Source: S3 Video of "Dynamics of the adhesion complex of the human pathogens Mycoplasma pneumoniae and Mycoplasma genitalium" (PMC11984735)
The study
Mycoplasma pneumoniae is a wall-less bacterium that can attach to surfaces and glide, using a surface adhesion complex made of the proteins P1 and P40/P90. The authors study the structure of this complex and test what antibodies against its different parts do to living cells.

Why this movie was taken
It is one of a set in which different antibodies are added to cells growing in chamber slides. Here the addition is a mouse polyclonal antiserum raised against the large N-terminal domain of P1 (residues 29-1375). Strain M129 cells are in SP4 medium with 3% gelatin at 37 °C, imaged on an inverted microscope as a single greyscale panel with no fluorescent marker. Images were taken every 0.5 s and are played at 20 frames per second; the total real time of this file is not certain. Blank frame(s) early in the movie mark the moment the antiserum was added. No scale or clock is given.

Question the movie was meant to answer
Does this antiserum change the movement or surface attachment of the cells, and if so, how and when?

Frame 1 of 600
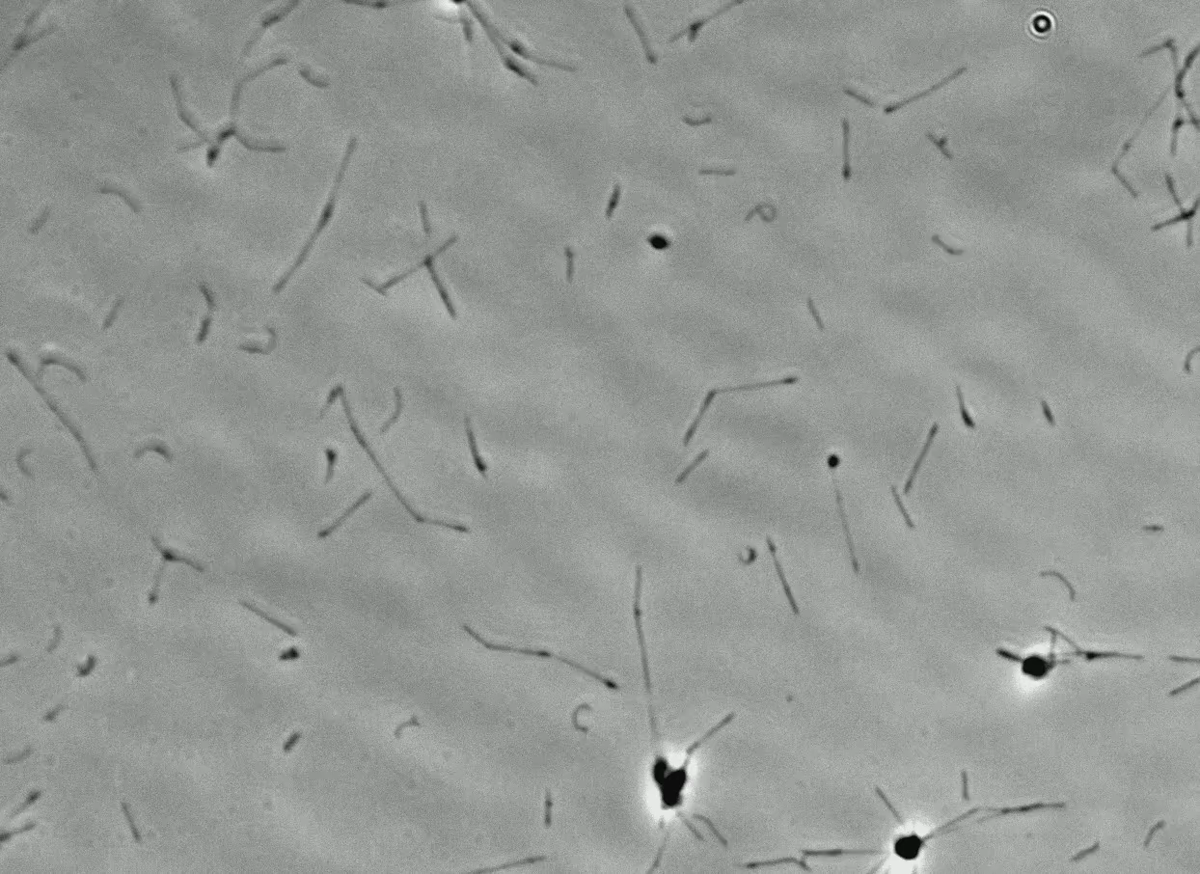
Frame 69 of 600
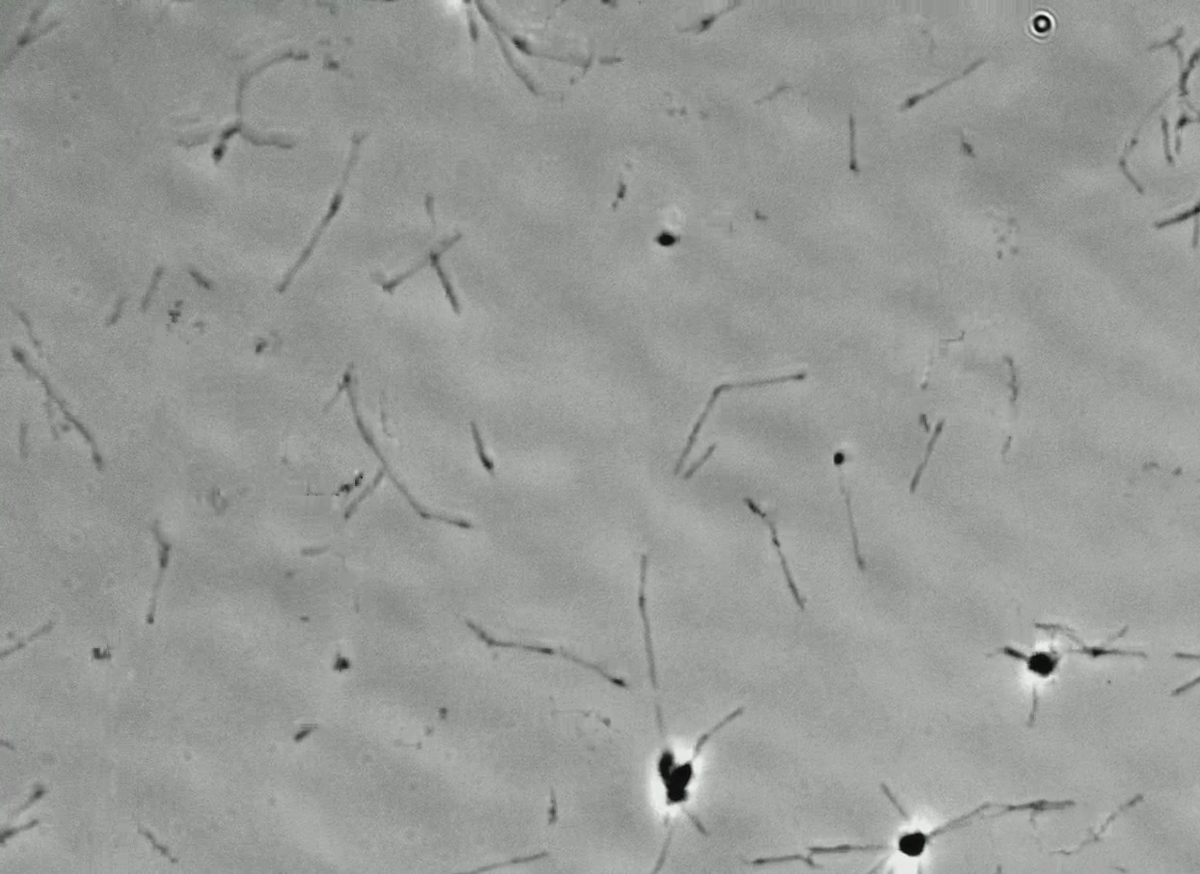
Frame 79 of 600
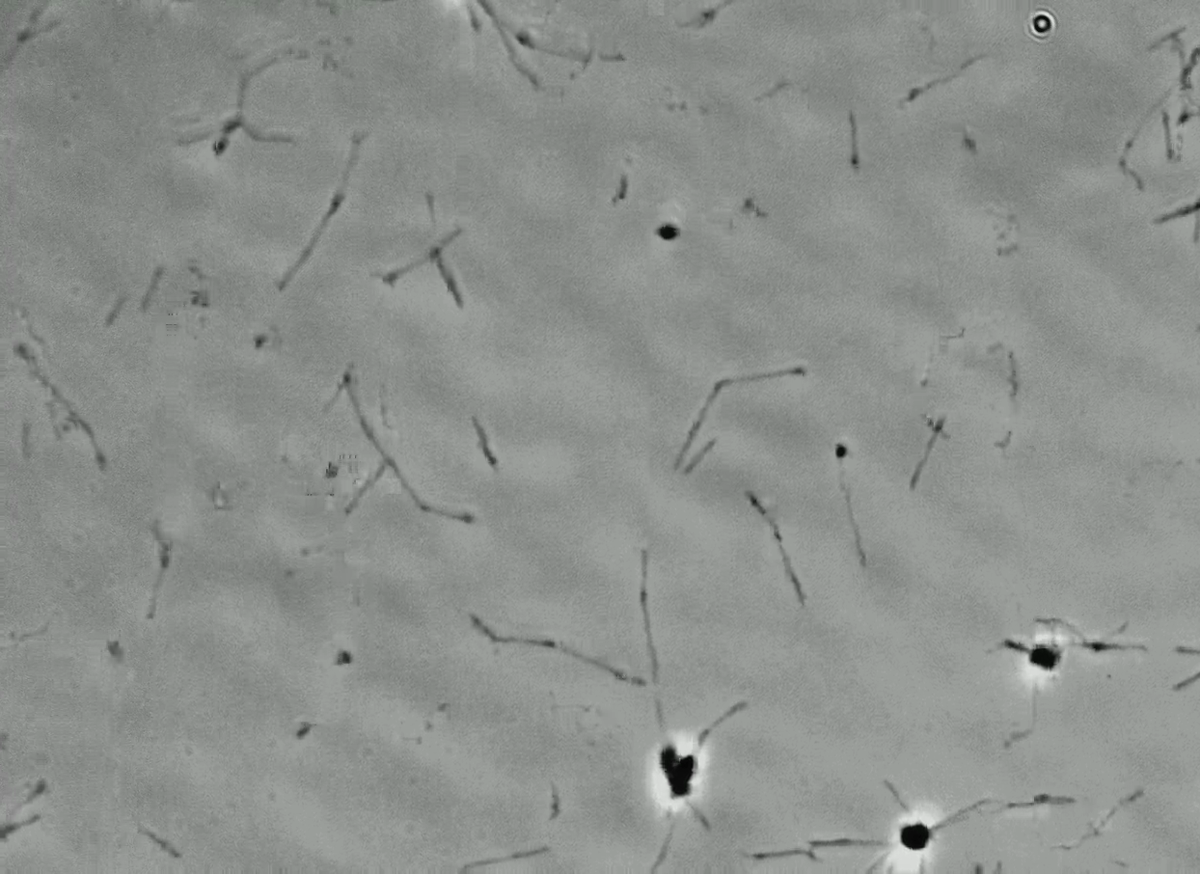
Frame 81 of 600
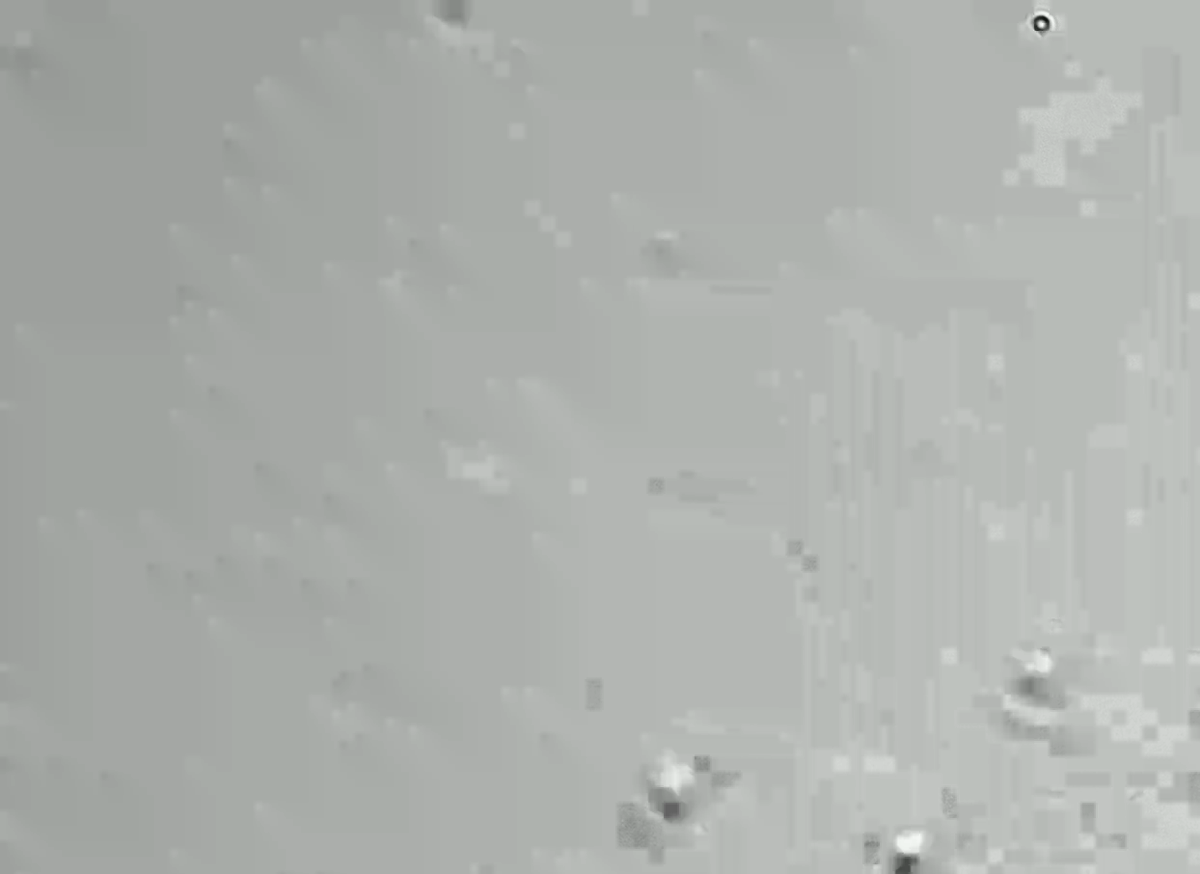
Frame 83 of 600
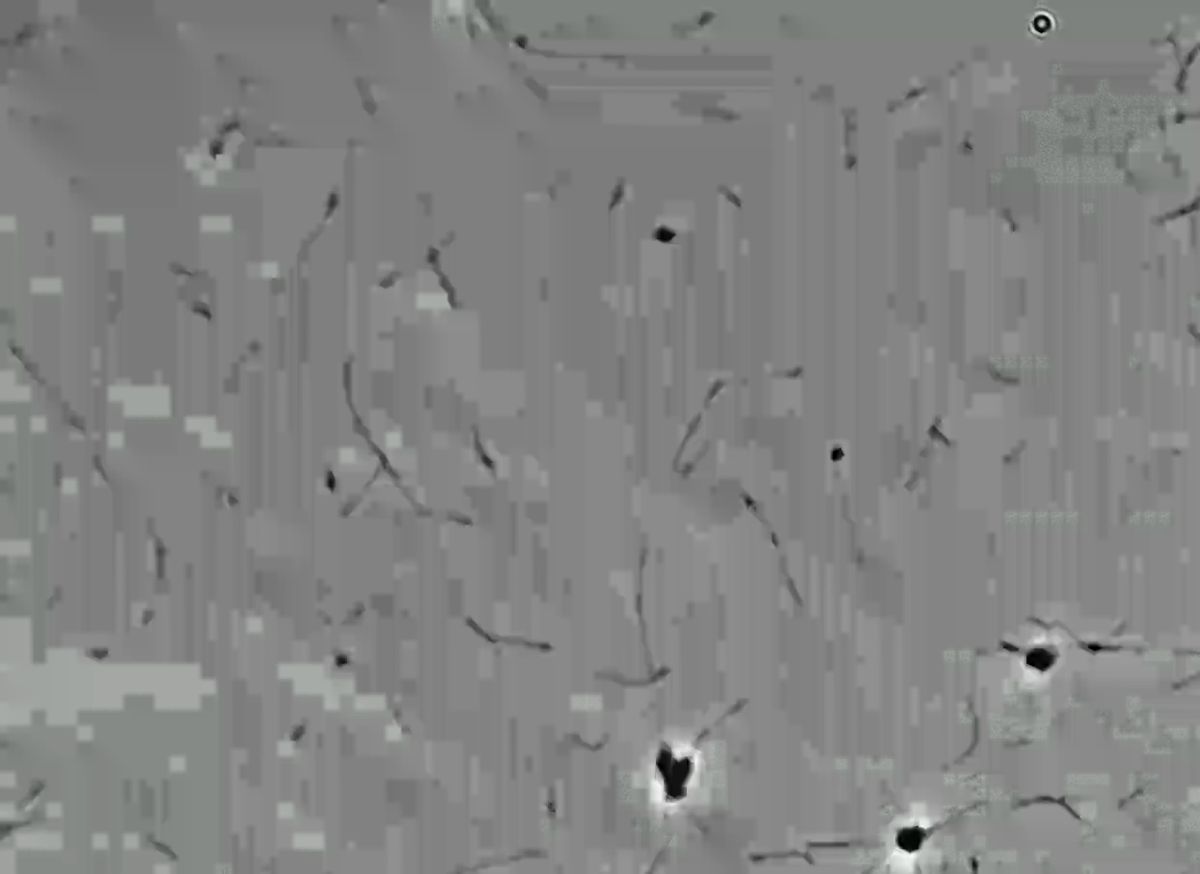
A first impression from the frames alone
Motility is lost mainly as fewer moving cells, while remaining gliders keep near-baseline speed until late. The notes' measurements show about 38% of short cells and fragments leaving their place within ten frames at the start, about a fifth to a quarter through most of frames 260-560, and 17% at the end. Movers still cover about one cell length in ten frames until the last fifty. If antibody simply removed a share of each cell's working adhesins, a graded slowing of all cells might be expected. Dropout with preserved speed suggests a threshold per cell (inference), for example when enough held adhesins outweigh the motor. The onset is hidden by compression, and there is no control serum.

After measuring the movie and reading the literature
Fewer bacteria glide, but gliders keep their speed
In this one recording the share of small bacteria gliding at any moment falls by about a third to a half after serum is added while those still gliding keep roughly their earlier speed, but nothing measured ties this to the antibody, and the paper's four replicate counts with this serum show no loss of motile cells.

Two things come first. The test this claim most needs, the same serum-free or pre-immune addition filmed the same way, does not exist among the movies. And the paper's own counts, four gelatin replicates with this serum, show no loss of motile cells.

The first reader saw gliding lost as fewer moving cells, with remaining movers keeping speed, and inferred a per-cell threshold set by antibody. The description holds in this one field. By tracking, 35% of small objects move in ten frames at the start, 22-25% in frames 256-465 and 17% at the end. Counting without tracking agrees: 49% of 83 starting objects left their place within 30 frames, against 24-27% later. No slowing of movers is detected until about frame 535, and the late drop to 0.68 has an interval reaching 1.21; slowing of 25-30% could hide in these intervals. The baseline is thin: about 35 frames, because compression freezes moving cells into ghosts even before serum is added, and frames to about 250 are unusable.

Are stopped cells locked? That cannot be settled. Of 19 clear glide-then-stop events after frame 255, 5 were seen to restart, 8 stayed still to the end and 6 were lost. In the whole-P1 movie, whose serum really stops cells, 17 of 63 restarted, so restarting does not separate the explanations. Stops are abrupt in S3, as a threshold would predict, but equally so in the other movies, so abruptness is not specific.

Is it the antibody? The P40/P90 serum, reported inactive, also shows a late fall in mover share to about 0.7, and the declines are not statistically separable; S3 does fall further in point estimate, and S4 loses focus late. The whole-P1 serum shows share and mover speed falling together to 0.28 and 0.32 of baseline, although in a different field from its own baseline. So the method can see slowing, which matches published slowing by free sialyllactose and reviewed anti-P1 antibody work.

The paper pools counts over minutes and gives no speeds for these sera, so an effect on pausing could escape it. But one field without a control cannot show one.

I commit to non-specific drift in stop-go gliding at about 65% (inferred). An antibody effect on pausing is about 15%, true threshold halting 10%, artefact 10%. Seen: fewer movers, no slowing detected. Untested: cause and mechanism. Uncompressed recordings with pre-immune serum and per-cell pause lengths would settle it.

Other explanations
1) Antibody-driven, all-or-none halting per cell (about 10%). For: 37 long gliding tracks hold speed (3.28 then 3.11 px/frame, p=0.15); 18 aligned stops slow only in the last 6-9 frames, near the smoothing width; 8 of 19 strict stops last to the end. Against: 5 of 19 restart; stop rate in S3 is not raised (1.38 per 100 moving frames at baseline, 0.51-0.76 later, edge-affected); S2 and S4 stops look equally abrupt, so abruptness is not specific; S4 decline; null replicates.
2) Weak antibody effect on pausing without locking (about 15%). For: S3 point estimates fall more than S4. Against: not separable; restart rate unchanged (0.17-0.25 against 0.21 per 100 still frames).
3) Measurement artefact (about 10%): short, noisier baseline, codec freezing, loss of fast tracks. Against: the no-tracking measure and projections agree.
4) Graded loss of working adhesins. Not detected in S3 but modest slowing is not excluded. S2 (whole P1 serum) shows it at population level: mover path 0.81, 0.54, 0.39, 0.32 as share falls 0.75, 0.52, 0.31, 0.28 of baseline, though post-serum S2 is a different field, and single long S2 tracks slow only slightly (3.83 to 3.63, p=0.07).

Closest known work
PMC11984735 (source, opened in passages): same movie; says no significant effect of this serum, while MCA4 slows, halts and detaches moving cells. Nearest outside paper: PMC8498583 (opened): free sialyllactose lowers both the number and speed of gliding M. pneumoniae (0.33 to 0.19 um/s), and only 78% of bound M129 cells glide. Same two readouts; differs in agent and in graded slowing. PMC4923136 (opened): review saying anti-P1 monoclonals lower speed over time and remove gliding cells (citing Seto 2005, not opened). PMC7560827 (opened, passages): antibodies to the P1 C-domain. Left as new: only that, in one movie of a serum reported inactive, the short-window mover share falls without detected slowing.

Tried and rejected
Restarting as proof against locked cells: rejected after a check, since S3 (5 of 19) and S2 (17 of 63) do not differ and many tracks are censored (S3 6, S2 35, S4 12 of 15). Baseline from frames 36-78: codec ghosts. Onset in frames 79-250: not recoverable. Place-vacated measure in S4: values near 1 reflect focus loss. First tracking run returned nothing. Drift: at most about 3 px per 10 frames where measurable. S1 not measured.

